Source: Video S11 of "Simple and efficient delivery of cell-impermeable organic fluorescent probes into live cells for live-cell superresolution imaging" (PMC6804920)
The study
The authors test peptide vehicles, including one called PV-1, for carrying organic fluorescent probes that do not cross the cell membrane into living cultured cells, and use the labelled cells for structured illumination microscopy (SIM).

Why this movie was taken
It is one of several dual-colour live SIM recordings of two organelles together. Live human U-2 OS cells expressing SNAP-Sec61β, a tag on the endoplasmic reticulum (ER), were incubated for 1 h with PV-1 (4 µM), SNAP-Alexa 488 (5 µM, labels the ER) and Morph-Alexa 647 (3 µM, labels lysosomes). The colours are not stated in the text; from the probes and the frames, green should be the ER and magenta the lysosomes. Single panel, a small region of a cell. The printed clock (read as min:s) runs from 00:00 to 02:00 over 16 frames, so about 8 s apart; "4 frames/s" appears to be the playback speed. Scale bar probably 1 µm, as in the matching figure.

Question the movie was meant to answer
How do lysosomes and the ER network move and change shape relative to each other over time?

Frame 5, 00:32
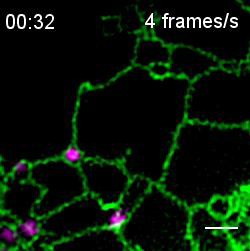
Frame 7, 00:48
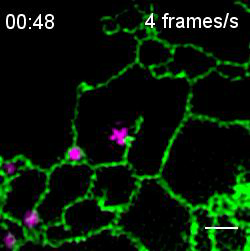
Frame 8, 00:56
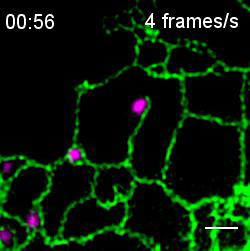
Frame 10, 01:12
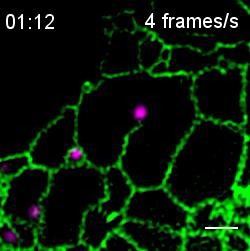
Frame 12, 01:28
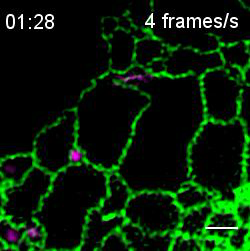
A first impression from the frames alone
ER seems to reach about 0.9 µm past a nearly stationary lysosome, near the later junction. From 00:56 to 01:04 the lysosome is compact and hardly moves, yet at 01:04 a faint, broken ER strand passes its flank and continues toward the far strand. It is gone at 01:12. A delay between the two labels could explain the tip's lead at 00:48, but not this one, because the lysosome was still. The lasting junction seen from 01:36 forms near where this strand pointed. This suggests that ER can extend here without towing, along a route used twice. It favours a shared track, or ER motors acting alone, over simple towing. The strand is dim, so a thin tubule swinging during the exposures or a reconstruction artefact remains possible.

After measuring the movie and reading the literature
A brief ER bridge past a resting lysosome
Once in one movie, while a lysosome sat still, a thin strand of the cell's membrane network appeared beside it for a single frame and nearly bridged the gap ahead, which fits the known habit of such strands to grow, fail to connect and pull back.

What cannot be tested comes first: there are no raw SIM images, no microtubule label and only one frame per 8 s, so the motor, the track and the direction of growth are unknown. The finding is one event in one movie.

A lysosome here travels with the end of an ER tubule, and the paper describes it as bound to that tip and moving with it (Fig. 4k). The first reader noticed that at 01:04 a faint ER strand passes the lysosome while it is still.

The strand is there. Green signal runs up the lysosome's right flank at 68 to 126, fades to 6 to 14 for about 0.15 µm, and returns at 38 to 105 below the far strand; empty mesh never exceeds 16. The published 64 s panel shows it. The lysosome's sampled positions at 00:56 and 01:04 differ by about 0.04 µm. By 01:12 the ER tip is 0.27 µm behind its centre.

Several results shrink the claim. The tubule already reached 0.28 µm past the lysosome at 00:56, so the new piece is about 0.6 µm, or 0.3 µm by an automated count that misses it altogether at a stricter threshold. The same lysosome is nearly still in two later intervals without ER passing it, so 1 of 3. No clear repeat was seen in 3 other movies. The strand's upper spot is greyer than nearly all comparable ER, probably compression, but lysosome signal there is not excluded. The later junction does lie within about 0.1 µm of where the strand landed, yet a branch point stood about 0.25 µm away in all five frames before it, so one coincidence says little about a route used twice.

The best reading is ordinary: a tubule that grew, failed to connect and retracted, about 60%. COS7 tubules grow at about 1.1 µm/s and give up at 0.25 per second, fast enough between 8 s samples. One-frame strands away from lysosomes appear in 2 of 3 movies, S8 and S10. A tubule swinging during the exposures would look equally broken (20%); one descending from the far strand is possible (10%).

What holds is modest: in this event, simple towing does not easily explain ER lying ahead of a lysosome whose sampled position has not changed. Growth by motors, by microtubule tips or by attachment to organelles is already in print. Likely closer papers could not be opened. Interest is low: a caution on 'moved together', drawn from a single case.

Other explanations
1. A tubule swinging, snapping or briefly fused across the mesh during the SIM exposures, so that it reconstructs dim and broken: 20%. For: broken signal; ripple on moving tubules in S8, S9, S10. Still real ER.
2. A thread coming DOWN from the far strand, or two tips meeting: 10%. For: bright bud at the far strand (38-105) and the gap below it.
3. The lysosome, or a thin process of it, reached up between samples and took or left ER there: 6%. For: 8 s gap; greyish upper spot. Against: it is back within 0.04 µm with unchanged shape.
4. SIM ghost or bleed-through from the lysosome: 4%. Against: 68-126 versus a faint halo, one side only, beyond the halo, absent at 01:12.
Shared track / route used twice: untestable, no microtubule label. Evidence both ways, n = 1: later joins at 01:52 (155, 79) and 02:00 (156, 80) lie within about 0.1 µm of the 01:04 landing point (154, 77), which favours it; but the far strand already has a branch point at (150-152, 67-70), about 0.25 µm away, in all 5 frames from 00:48 to 01:20, and the strand itself moves.

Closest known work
Nearest opened: PMC11494354. COS7 ER tubules spawn, grow at about 1.1 µm/s and often retract before fusing (0.25 per s); it names motors on acetylated microtubules as the commonest growth mode, with microtubule tips and attachment to endosomes, lysosomes or mitochondria as others. Same: failed bridge, several growth modes. Left as new: only the juxtaposition, one tubule attached near a paused lysosome reaching past it once. PMC6804920 (source, opened): lysosome bound to an ER tip. PMC8355327 (opened): active tubule motion, organelle contacts, tip attachment complexes; no such event in passages read. PMC7090928 (abstract only): ER extension by motors or microtubule tips. PMC8732269, PMC8302662 (abstracts only): ER, microtubules and lysosome distribution. Ids recalled from memory for likely closer work (PMC7744115, PMC7926257, PMC2922647) were not in the open collection and remain unread leads, so even that residue may be in print.

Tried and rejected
The first transient-strand detector failed its positive control, missing the 01:04 strand; its counts are discarded. A looser version hits the strand at thresholds 12 and 20 (about 0.3 µm truly new) but not at 35, and mixes in ripple and sideways-moving tubules; its S8 rates (0.37-0.48 per 10 µm² per frame at an assumed 33 px/µm) are not used as a base rate. Drift rejected: the parked lysosome moved about 0.4 px between 00:56 and 01:04. Repeated frames rejected: consecutive frames differ.

